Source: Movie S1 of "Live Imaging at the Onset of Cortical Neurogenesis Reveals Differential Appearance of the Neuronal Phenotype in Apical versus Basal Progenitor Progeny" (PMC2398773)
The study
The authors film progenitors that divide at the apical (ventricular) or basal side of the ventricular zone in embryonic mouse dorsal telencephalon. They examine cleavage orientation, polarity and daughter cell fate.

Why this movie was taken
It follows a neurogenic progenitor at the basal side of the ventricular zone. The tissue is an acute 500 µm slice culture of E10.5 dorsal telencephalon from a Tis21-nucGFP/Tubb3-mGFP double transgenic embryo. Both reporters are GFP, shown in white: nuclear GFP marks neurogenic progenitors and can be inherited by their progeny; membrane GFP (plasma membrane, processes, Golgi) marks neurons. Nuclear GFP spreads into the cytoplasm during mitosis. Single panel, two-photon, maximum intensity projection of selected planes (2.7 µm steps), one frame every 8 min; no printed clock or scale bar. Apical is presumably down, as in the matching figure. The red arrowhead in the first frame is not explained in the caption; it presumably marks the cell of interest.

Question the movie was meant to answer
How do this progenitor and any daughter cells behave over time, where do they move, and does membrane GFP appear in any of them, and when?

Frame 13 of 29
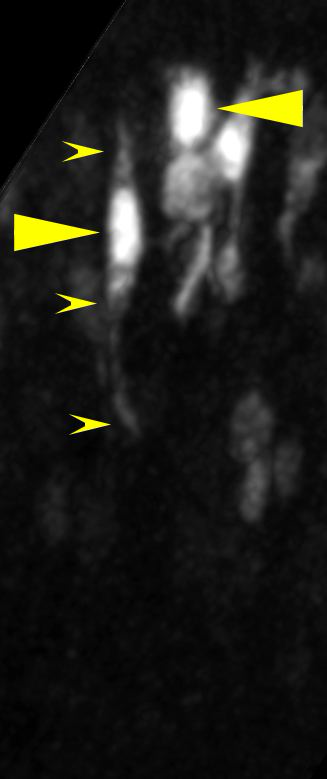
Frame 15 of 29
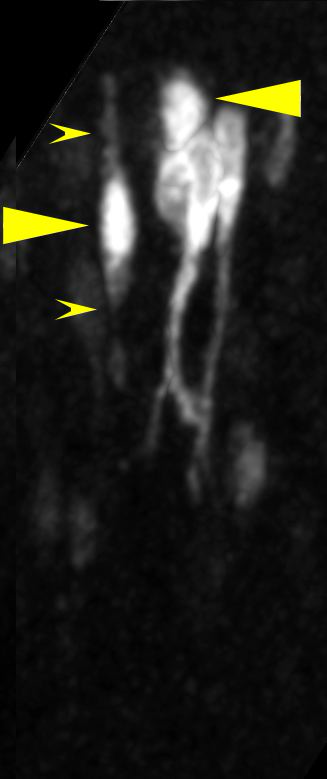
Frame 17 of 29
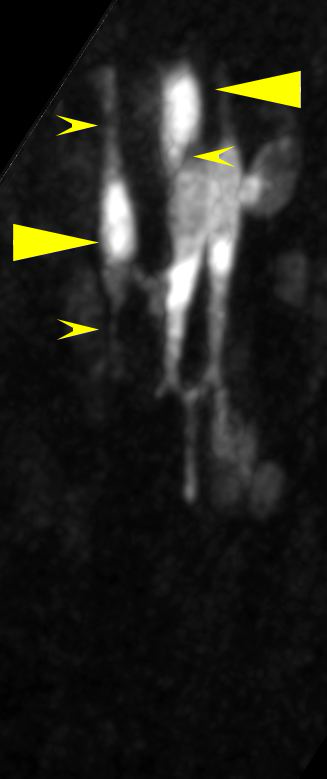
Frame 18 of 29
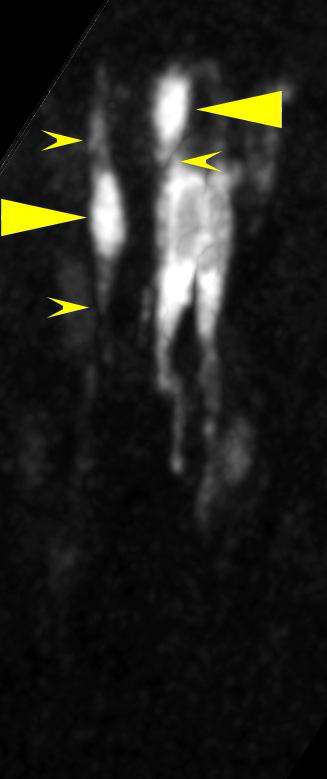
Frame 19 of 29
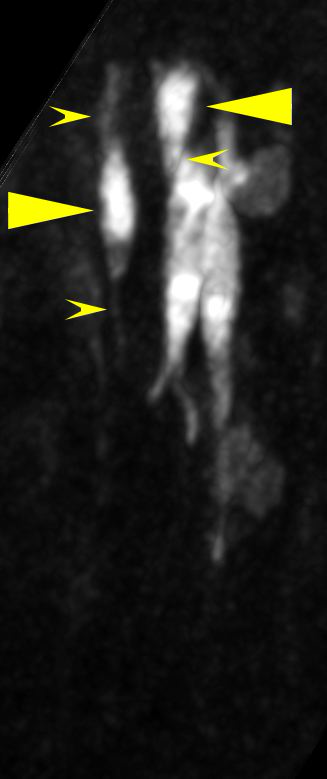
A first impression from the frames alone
The neurons seem to extend or drift about a body length away from the pia before reversing and moving to it. Seen: the apical limit of the bright cell bodies moves closer to the deeper nuclei from about frame 13 to frames 20-22, so the sister is left alone at the pia with the neurons beneath it. It then moves back basally, and by frame 26 the neurons are beside the sister. The deeper nuclei move much less than the neurons in either phase. My notes emphasise only the final basal move. Inference: young neurons may make a slow apicalward excursion, or stretch, followed by a fast basal rebound, rather than moving only outward. Known: retrograde movement toward the ventricle has been described in some later-born cortical neurons, but I do not know whether it occurs at this stage. New cells entering the projection could create part of the first phase.

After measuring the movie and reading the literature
Two young neurons dip inward, then return outward
In one early mouse cortex slice, two neighbouring newborn neurons slid about one to two cell lengths toward the inner (ventricular) side, and at least one appears to have gone back to the outer edge, a behaviour the authors already describe for another neuron in the same study.

The test that would settle this, 3D tracking of nuclei, cannot be run: only a projection of selected planes is available.

Beside the labelled daughter pair, two unlabelled neurons with bright Golgi spots move toward the ventricle (2 of 2). They come into view between frames 12 and 15, just below the pial daughter, each with a thin process pointing apically. The Golgi lies at the apical pole. Over 40-50 minutes the Golgi and the dark nucleus behind it advance while the process shortens. The right Golgi moves 176 px by frame 20; the left about 72 px by frame 19. Nuclei move about 136 and 67 px, a noisy measure. With the scale inferred from Fig. 4A that is roughly 16 and 8 µm, or two and one body lengths. The right cell (1 of 2) then appears to move 192 px back, joining the pial row by frame 26; the left cell's return cannot be tracked securely.

Drift does not explain the outward phase: pial edge and sister shift slightly the other way, and a dim neighbouring cell and the deep nuclei stay near the same depth. Against the reading: about 20-70 px of the return is shared movement, the somata also stretch, the cells enter the projection late, and identities blur at frames 21-23. A slow excursion with a fast rebound is not a rule: Golgi speeds here are 25 and 32 px per frame, and in Movie S6 the neuron goes out in about 3 frames and takes about 13 to return.

Movie S6 clearly repeats the round trip in one neuron. Movie S5 does not establish the apical phase, because the distance to the deep nuclei did not change over the part that could be measured. Movie S2 could not be judged. That is 1 of 3 opened.

The source paper already reports this behaviour. Fig. S4B describes a neuron that migrates apically and returns, and the legend says most neurites growing in the ventricular zone accompany migrating neuronal bodies. Transient apical migration of this movie's left daughter is also noted. This pair, visible in Fig. 4A, is not described; Figs 5 and S3 do not plot such movements. Later multipolar neurons also move up and down.

So the observation stands and the two-phase inference is partly supported, as a further example of a published behaviour. Cause, neuron type and occurrence in vivo are untested; near-synchrony and a trailing Golgi in one cell are leads only.

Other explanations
1. New cells entering from adjacent planes create the first phase (about 10%). FOR: cells appear between frames 12 and 15. AGAINST: from 15 to 20 both Golgi spots and outlines are followed step by step.
2. Swap of identity at frames 21-23, so that the return belongs partly to another cell (about 25% for the return only). FOR: outlines touch. AGAINST: the lowest soma edge retreats smoothly (355, 290, 234, 194, 166).
3. Only Golgi/membrane moves, or pure stretching (about 5%). FOR: somata elongate in frames 17-21. AGAINST: dark nuclei move and a basal gap opens above the right soma (frames 20-22).
4. Drift or registration (under 3% for the outward phase; explains a minority of the return).
5. Tilt through z: a few per cent, not excludable without 3D data.
6. Active nucleokinesis versus passive displacement or recoil: not separable.

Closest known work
Nearest: PMC2398773 (source, opened). Same: neuron soma moves apically along an apical neurite, then basally to the neuronal layer (Fig. S4B/Movie S6). Different: other cells, two neighbours together, and neurites not seen to reach or flatten at the ventricle. New here is only this undescribed pair.
PMC4231986 (opened): review; later multipolar neurons move sideways, up and down, then reorient Golgi and centrosome to the pia. Later stage, multipolar.
PMC4309187 (opened): review of interkinetic nuclear migration; progenitor nuclei, not neurons.
PMC8356022 (abstract only): photoreceptor nuclei make fast apical, slower passive basal moves; other tissue.
Later-born retrograde migration to the ventricle is recalled, not tested.

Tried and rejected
Automatic soma mask: merged the sister with the neurons, so its top edge is useless; frame 14 includes a process. Deep-nuclei centroids were contaminated by neuron processes, so individual peaks were used. Nuclear minima ambiguous after frame 21. Left-cell identity after frame 21 not accepted. S5 was first counted as a weak repeat; measurement against deep nuclei removed it for the apical phase. The S5 pial-edge estimate is unreliable in its first frames. 'Slow out, fast back' rejected as a general rule: S6 takes about 3 frames out and 13 back. Searches found no closer paper than the source.

